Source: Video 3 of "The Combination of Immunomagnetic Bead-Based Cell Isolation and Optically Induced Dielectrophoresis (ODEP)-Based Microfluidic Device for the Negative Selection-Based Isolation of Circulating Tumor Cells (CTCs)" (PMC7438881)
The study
The authors combine magnetic-bead labelling of leukocytes with ODEP, in which light projected onto a photoconductive chip under AC voltage (10 Vpp, 3 MHz) exerts force on cells. Human SW620 cancer cells model CTCs; human Jurkat cells carrying 50 nm magnetic beads via anti-CD45 antibody model leukocytes.

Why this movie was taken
It illustrates the second ODEP step, in the side microchannel (500 µm wide), on cells collected there by a first step. SW620 cells carry Calcein Red-Orange (red, a viability dye); Jurkat cells carry Alexa Fluor 488 antibody (green). Projected patterns include circular light images on SW620 cells, unlit O-ring-like partitions around them, and a rectangular light bar (1.2 mm x 420 µm) movable at 10 µm/s. The first frame is bright field with projected light, the last is fluorescence. It is unsure whether the file covers the whole step, and whether the starting sample had 5 or 10% SW620 cells. No clock or scale bar.

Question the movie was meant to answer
How do the two cell types in the side microchannel respond to the projected light patterns, and which cells are present at the end?

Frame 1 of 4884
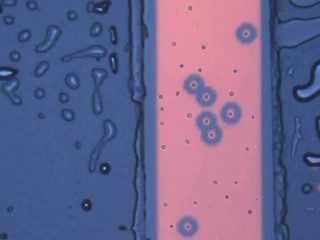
The system is a mixed suspension of two human cell types in a microchannel, sorted by the force each cell feels in a light-shaped electric field. SW620 colon cancer cells stand in for CTCs. Jurkat T cells express CD45 and carry magnetic beads through it, so they stand in for the bead-bound leukocytes that bead-based removal leaves behind. Where light makes the chip conductive, the field concentrates and polarises the cells. In ODEP work generally, living cells in low-conductivity medium at MHz frequencies are drawn toward lit areas, because their intact membranes enclose a conductive cytoplasm. The pull also depends on cell size and membrane properties. The experiment asks whether a moving light bar can carry Jurkat cells away while SW620 cells stay parked.

At the start, the cells are round, mostly single and dispersed, with no sign of spreading or attachment. Seven each sit in a small lit spot inside an unlit ring, which should hold the cell and isolate it from the surrounding field. Roughly two dozen others lie free in the broad illuminated area. By design the ringed cells are SW620 and the free ones probably Jurkat, but bright field shows neither Calcein nor CD45 label, and the cells look similar. One frame cannot show motion or force.

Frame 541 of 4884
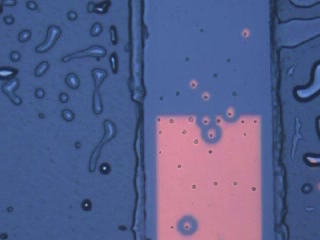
The light bar's trailing edge has begun sweeping along the channel, and free cells that meet it are held just inside it; about six line up there now. The field gradient is steepest at the edge, so a polarised cell about to be left in darkness is pulled back into the light. Deeper in the bar the field is nearly uniform and gives little sideways force. Yet several free cells there wandered many cell diameters while others kept still, so slow flow probably moves the loose ones.

The enclosed cells, SW620 by design, stay put. As the edge passes, the uppermost three each keep their own lit spot, and their unlit rings evidently kept the bar from capturing them.

The sweep is leaky, however: seven free cells now lie in the dark. Two toward one channel side have not moved since the start, so surface adhesion probably beats the pull. One beside the cluster shifted about two diameters and was left as the edge crossed an unlit ring. The other four first rode the edge, then slipped and drifted back; two of them slipped right beside a ring, where the lit edge is interrupted and the hold is probably weaker. Whether these stragglers are Jurkat cells remains unknown without the labels.

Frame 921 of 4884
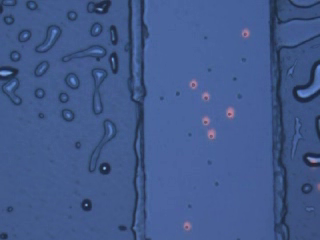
The bar has carried its load out of view, completing the spatial separation here: about a dozen free cells leave with the light, while all seven parked cells remain in their own lit spots. As the edge overtook cells that had been sitting deeper in the bar, they joined the row just inside it and kept pace. This supports an edge-localised pull strong enough to balance drag at the bar's speed. The lowest parked cell stayed in place as the edge passed its unlit ring.

Capture still leaks. Four more cells dropped behind at different points, leaving about eleven unlit cells. Adhesion still fits three of them: the two near one channel side, and one further down that has kept its place since the start and let the edge pass over it. Several others wander in different directions, one far across the channel, so they are not stuck. Weak local flow probably moves them. They may float above the chip, where the field gradient is weaker, or polarise poorly. Their identity still needs fluorescence.

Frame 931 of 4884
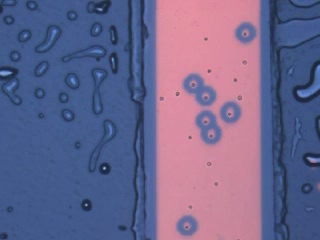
The leftover free cells get a second chance to be captured: the light bar has been projected again over the whole stretch, so the field acts once more on all eleven cells that the first sweep dropped. I was premature in calling the separation complete, as that pass evidently only thinned the free population.

The seven parked cells keep their lit spots, and the restored unlit rings again separate them from the bar. The free cells show no rush toward any boundary. Several shift by less than a cell diameter in one direction, while their parked neighbours hold still. This fits slow drift or a brief pull as the field returned, and suggests that those cells are not firmly stuck. Well inside a uniformly lit area, a polarised cell feels little sideways force.

The free cells look crisper, but the light itself adds contrast, so this does not prove they were drawn toward the chip. The next moving edge will test which stragglers can still be carried.

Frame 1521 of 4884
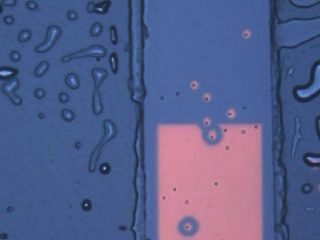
The second sweep recaptures some cells that the first one dropped, so their earlier escape was not a permanent inability to polarise; this weakens my earlier suggestion of poor polarisation for them. As the bar's trailing edge moves steadily down the channel, several free cells gather just inside it and travel with it, shifting sideways on the way. One is pushed around the shoulder of a parked cell's unlit ring and slips into darkness there, so the interrupted edge beside a ring probably holds cells less well. A general lack of pull is less likely: in related work at the same voltage and frequency, bead-bound Jurkat cells follow light bars at up to about 118 µm/s [PMC10745986], far above the 10 µm/s planned here.

Two cells on the opposite side do not move at all, and the edge passes over them a second time. They are probably stuck to the chip. Before the edge reached them, other free cells wandered several diameters in different directions within even light, probably carried by weak local flow, which may also float cells out of the strongest gradient.

All seven parked cells hold position, five now in their own spots outside the bar. Three free cells remain unlit; eight are still within the bar. Their identity is still unproven.

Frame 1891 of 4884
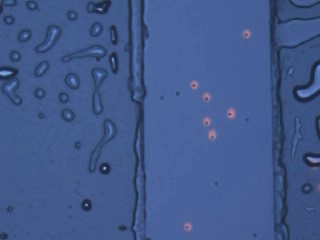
The second sweep finishes clearing most of the free cells, and the leftovers suggest two ways a cell can escape. Seven of the eight cells still in the light gather just inside the trailing edge and move steadily down the channel with it, so the edge's pull matches their drag.

The eighth does not shift in even light or after the edge passes over it, so it is probably stuck to the chip, like the pair on the opposite side. By contrast, a cell that had kept pace at the bar's corner is left in the dark near the limit of view. The pull there may be weaker, or the cell may have sat slightly too high. The earlier dropout near the channel side keeps drifting, so it is loose but no longer held.

All seven parked cells, SW620 by design, remain in their spots, the last one undisturbed as the edge crossed its ring. Five unlit free cells are now visible, fewer than the eleven after the first sweep: repetition helps, but adhesion may limit it. Their identity still awaits fluorescence.

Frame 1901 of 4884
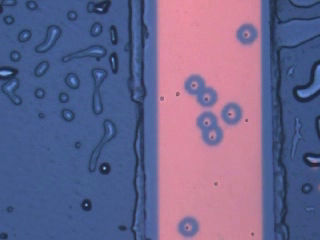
A third capture attempt begins: the bar is projected again over the whole visible stretch, so the field acts once more on the five free cells that two sweeps left behind, against eleven at the last reset.

These cells sort by how freely they move. The cell dropped at the bar's corner shifts about half a cell diameter inward, and the drifting cell beside the central cluster moves slightly the same way. The pair on the opposite side and the single cell lower down hardly move, which strengthens the case that they are stuck to the chip. The mobile cells may be feeling a brief pull or residual flow; this interval is too short to tell.

All seven parked cells keep their places as the unlit rings reappear. Several sit off-centre in their lit spots, so weak adhesion could be helping the light hold them. The loose pair seem the likeliest to be carried off next.

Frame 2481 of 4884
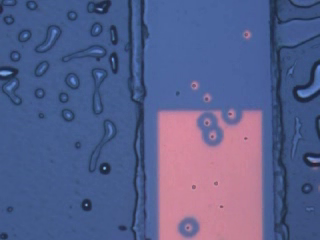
The third sweep shows that adhesion here can be temporary. I was wrong to treat both cells of the opposite-side pair as permanently stuck. The outer one, fixed since the start, lets go and travels about nineteen cell diameters down the channel and toward the centre, at roughly three times the bar's speed, with the edge still well behind it. It then stops abruptly close to the single fixed cell lower down and stays there. Edge pull cannot easily explain this; probably a weak attachment gave way, the cell rose into faster flow, then settled and attached again. Other loose cells drift broadly the same way at that moment, but more slowly. Its former partner stays put and is left in darkness a third time, and the single cell lower down also holds firm.

The cell beside the cluster drifts about four diameters along the channel, also ahead of the edge. At least two more loose cells enter view near the level of the lowest parked cell, and one crosses much of the channel and leaves again, so the free cells in view are not a closed population.

All seven parked cells resist this drift, held by their light spots, adhesion or both. Three now sit outside the bar and a fourth straddles its edge. No free cell has yet lined up there.

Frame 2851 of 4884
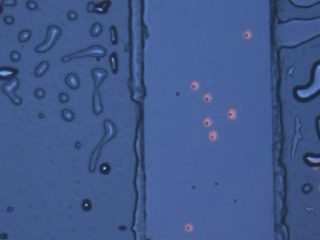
The third sweep catches mainly mobile cells and leaves attached ones behind. The cell that had been drifting beside the cluster meets the trailing edge and travels just inside it until out of view. A second loose cell drifts back toward the edge, then reverses and is dragged down the channel with it. That reversal against its own drift is good evidence that the edge exerts a real pull, rather than flow moving everything.

The pull still fails for two cells above the lowest parked one, including the cell that had broken away from the opposite side and resettled here. They hold their places in even light and stay put as the edge crosses, so both are probably attached to the chip, the second of them anew. The opposite-side straggler also remains fixed. Near the limit of view the second captured cell slips out of the edge and drifts about five diameters back up the channel, becoming a third dark cell beyond the pair. The neighbour riding the same edge is not lost, so the hold varies from cell to cell.

All seven parked cells, SW620 by design, stay in place, against four visible unlit cells. Without labels, purity remains unproven.

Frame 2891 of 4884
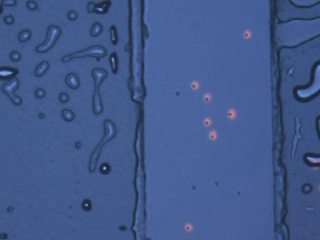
The third sweep is over in this view, leaving one loose cell to drift while the rest stay anchored. With no bar edge nearby, that cell, the one that slipped from the edge, moves about two cell diameters back up the channel, against the sweep direction, and slightly toward the near side wall. It barely moves at first, then makes most of the trip in a short burst. A light-driven pull is unlikely here, so weak, unsteady local flow probably carries it. The move continues the drift that began as soon as the bar lost it.

The neighbouring pair and the opposite-side straggler do not shift, although the pair probably feels similar flow, which strengthens the case that they are attached to the chip. All seven parked cells, SW620 by design, also hold, by light, adhesion or both. Four unlit cells remain, unidentified without labels.

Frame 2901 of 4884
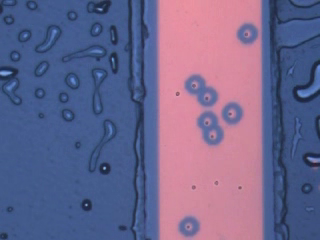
A fourth capture attempt begins, with the bar's light restored over all four free cells, and only one of them proves mobile. The loose cell beyond the attached pair moves about one and a half cell diameters further up the channel, while the pair and the opposite-side straggler stay within a small fraction of a diameter of their places. Its movement continues the drift seen in darkness and does not head for the nearest side edge of the bar, so weak flow remains the likelier cause. A brief pull as the field returned is also possible, since loose cells shifted at earlier resets.

The straggler has now outlasted three sweeps, so it is probably attached firmly enough to resist this edge force. All seven parked cells, SW620 by design, hold steady inside restored rings, several still off-centre, consistent with some adhesion. The free population has fallen from eleven at the first reset to four, and the loose cell is the best candidate for removal. Identities remain unproven.

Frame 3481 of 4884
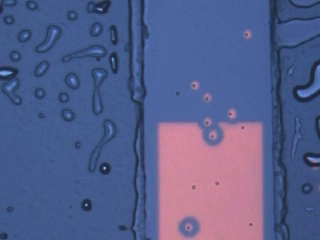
The loose cell now shows flow and the light's pull acting against each other. In even light it drifts steadily up the channel by about twenty cell diameters, too far for the brief light-on pull I had allowed for. It then meets the oncoming trailing edge, reverses and moves down the channel just inside it, keeping pace with the bar. Its drift ran at roughly 60% of the edge's speed, so if that flow persists, the pull overcomes more drag than the bar's motion alone would create. The cell is therefore still polarisable.

Flow also undermines clearance: another cell enters by the near side wall, level with the lowest parked cell but across the channel from it, and lingers there, possibly an escapee carried back from further down the channel. Five free cells are now visible instead of four.

The opposite-side straggler is left in darkness a fourth time and the pair does not shift, further supporting attachment. All seven parked cells, SW620 by design, hold despite this flow, four now outside the bar and one at its edge. Labels are still needed to prove identity.

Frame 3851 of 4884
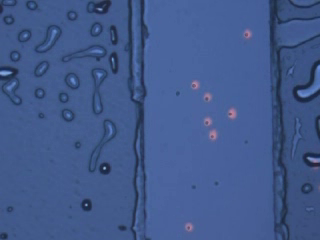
The bar's edge keeps one mobile cell and loses another, so capture depends on conditions around the cell as well as its ability to polarise. The cell that reversed at the edge rides just inside it until within about three diameters of one of the attached pair, then drops into darkness, drifts several diameters back up the channel and veers, slowing, toward the near side wall. I treated its capture as a comfortable win over drag, but the hold was fragile: it had already slid to the very boundary and back before it was lost. The attached neighbour may have distorted the field, but this is a guess. The cell now looks fainter than the equally unlit pair, so it probably floats higher, where the gradient is weaker.

The newcomer by the near side wall wanders toward the centre, then the edge catches it and carries it out of view. The pair and opposite-side straggler stay fixed again, further supporting adhesion. All seven parked cells, SW620 by design, remain, the lowest undisturbed by the edge's passage. Four unlit cells persist, their identities unproven.

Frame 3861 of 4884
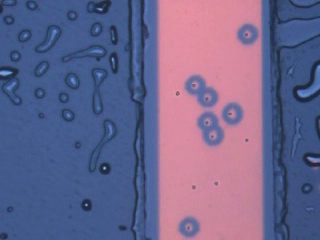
A fifth capture attempt begins, with the field restored over the four remaining free cells, and again only one proves mobile. The loose cell near the side wall shifts about half a cell diameter up the channel, continuing its earlier drift and not turning toward the bar's nearby side edge. Weak flow therefore remains the likelier cause than a sideways pull.

This cell now looks almost as distinct as the attached pair. It may have been drawn down toward the chip as the field returned, but the light adds contrast, so that is only a guess, and its earlier faintness becomes weaker evidence that it floats high.

The pair and the opposite-side straggler stay fixed, the straggler having outlasted four sweeps. All seven parked cells, SW620 by design, hold within their restored rings. The free population is four, as at the previous reset, so repeated sweeping is reaching a limit, probably set by adhesion and by flow returning cells. Identities remain unproven.

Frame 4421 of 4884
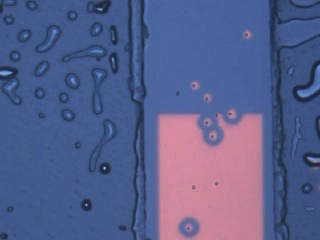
The fifth sweep recaptures the loose cell lost from the fourth, so its escape did not reflect a lasting loss of polarisability. In even light this cell first drifts unevenly up the channel by about sixteen diameters. It turns back while the trailing edge is still about three diameters behind it, pauses, and is then overtaken and carried down the channel at the edge's speed. A change in the slow flow fits the start of that turn at least as well as the edge's short-ranged pull; the matched speed afterwards is the better evidence of capture. Even if the cell floated high before, as I suggested, it now lies within reach of the gradient.

While carried, it also shifts four to five diameters toward the centre, probably through cross-flow or unevenness along the edge. It has now entered the narrow lit gap between two parked cells' rings, where the interrupted edge could weaken its hold or a ring could trap it.

The opposite-side straggler stays dark after a fifth pass, and the attached pair, not yet reached by the edge, stays put. All seven parked cells, SW620 by design, hold, three now fully outside the bar. Identities remain unproven.

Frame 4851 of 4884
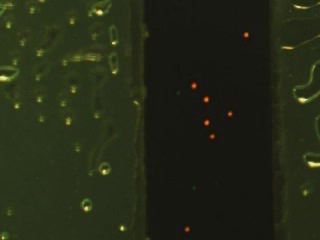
The fifth sweep removes the last loose cell, and fluorescence finally identifies most of those left. The gap between the rings does not stop that cell: it passes through, rides just inside the edge between the two attached cells and leaves view with the bar, while the pair stays put in darkness.

The spots around the parked cells then go out, shortly before the fluorescence view. The seven cells now look as dark as the others and still hold; only the lowest shifts, by about half a diameter. Their light is therefore not needed to keep them in place over this short time, so adhesion, settling or slack flow is enough.

All seven carry Calcein Red-Orange, confirming them as SW620. Their membranes are probably still intact, because the dye stays only in cells that do not leak.

The opposite-side straggler gives a faint Alexa Fluor 488 signal, and so does the member of the pair that had once sat beside it. They are probably Jurkat cells retained by adhesion; weak antibody labelling or a short exposure could explain the dimness. The pair's other member, fixed since the start, shows neither label clearly: perhaps a poorly stained Jurkat cell or a dead cell. Recovery in view is strongly enriched but not pure. The carried cells left before labelling could be read, so their Jurkat identity remains inferred.

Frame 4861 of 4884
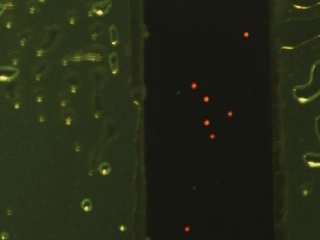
The system does not visibly change: all seven Calcein-positive SW620 cells and the two faint Alexa Fluor 488-positive cells, probably Jurkat, keep their places. The projected spots had already gone out before the fluorescence view, so adhesion, settling or slack flow, not trapping light, most likely keeps the SW620 cells where they are.

Successive fluorescence frames differ so little that this may be a single picture held on screen. Steady positions and a steady Calcein signal here are therefore weak evidence about drift or membrane leakage; what stands is that each SW620 cell held its dye when it was imaged.

The other member of the attached pair still gives no clear label, so it remains unidentified. The visible labelled population is seven SW620 cells to two probable Jurkat cells, enriched but not pure.

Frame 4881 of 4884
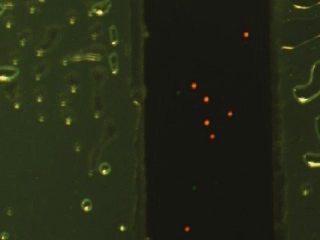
The cells show no change in this final stretch, so the outcome stands: all seven Calcein-positive SW620 cells and the two faint Alexa Fluor 488-positive cells, probably Jurkat, keep their places. Since the view may be a held picture, the steady Calcein signal says little more about membrane integrity than the first fluorescence frame did.

At the place of the unlabelled member of the attached pair there is a barely detectable trace, so the cell is probably still there. The trace shows no clear excess in the Alexa Fluor 488 signal and could be scatter or autofluorescence as easily as very weak CD45 staining, so it does not identify the cell.

Taken together, the moving edge carried off most loose cells, while SW620 cells stayed in their light spots and kept their places after the spots went out, so adhesion or settling probably helped hold them. The remaining contaminants fit attachment to the chip better than failure to polarise. The visible population is strongly enriched for SW620, but not pure, and the Jurkat identity of the removed cells remains inferred.

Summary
Light projected on the chip creates local electric field gradients, which polarise cells and pull on them most strongly at the edges of lit areas. At frame 1, seven cells sat in lit spots inside unlit rings, with about two dozen free cells around them. Five sweeps followed, starting near frames 1, 931, 1901, 2901 and 3861. In each, loose cells met the bar's trailing edge and many travelled just inside it. Capture was leaky, often beside an unlit ring: about eleven unlit cells remained after the first sweep, five after the second, and four after the third and fourth. Attached cells resisted the edge, while drift, probably from weak, unsteady flow, moved loose cells and brought others into view. One attached cell let go near frame 2350, travelled about nineteen diameters and stuck again by 2440. The fifth sweep removed the last loose cell. The spots went out between frames 4816 and 4825, and the parked cells stayed. By frame 4851 all seven showed Calcein, identifying them as SW620. Two cells gave faint Alexa Fluor 488 signals. The movie has no clock, so times are frame numbers only.

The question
The movie answers partly. Parked cells stayed in their spots through five sweeps (frames 1–4816) and kept their places, within about half a diameter, after the spots went out (4825–4851); fluorescence confirmed them as SW620. The fluorescence frames barely differ and may be a held picture. Most free cells moved with the bar's edge and left view (541–1891, 2851, 3481–4851), but they were never seen labelled, so their Jurkat identity is inferred from the design. At the end, seven SW620 and two faint, probably Jurkat, cells are visible, plus one attached cell with at most a trace of signal. The result is strong enrichment, not purity. The two cell types received different light patterns, so the movie does not show that they differ intrinsically in their response. Adhesion or settling probably helped hold SW620 cells, since they stayed put without light.

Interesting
1. Adhesion may limit purity, and it is reversible. The straggler near one side wall and one member of the attached pair held from frame 1 to the end. The other pair member first held beside the straggler, then detached and re-attached (2350–2440). A different free cell had rested at that same final place (about 388–667) before the first sweep carried it off, so the site may be locally sticky. I am fairly confident of attachment, but not its cause. Compare passivated and untreated chips, and test bead-free Jurkat cells.

2. The remaining Alexa Fluor 488 signals are weak, and the longest-held pair member is almost unlabelled. Low CD45 or poor staining, dead cells, or a short exposure could explain this. Confidence is low. Measure CD45 and bead load per cell, with a nuclear and a death stain.

3. Loose cells escaped and were later recaptured (3481–4421), so holding seems to depend on more than fixed cell properties. In related work, bead-bound Jurkat cells follow light at up to about 118 µm/s at the same voltage and frequency [PMC10745986], so losses at a planned 10 µm/s are surprising. Cell height, flow or edge interruptions at the rings could matter; the recapture is clear, its cause uncertain. Track cell height and tracer beads with the field on and off, and sweep with and without rings.

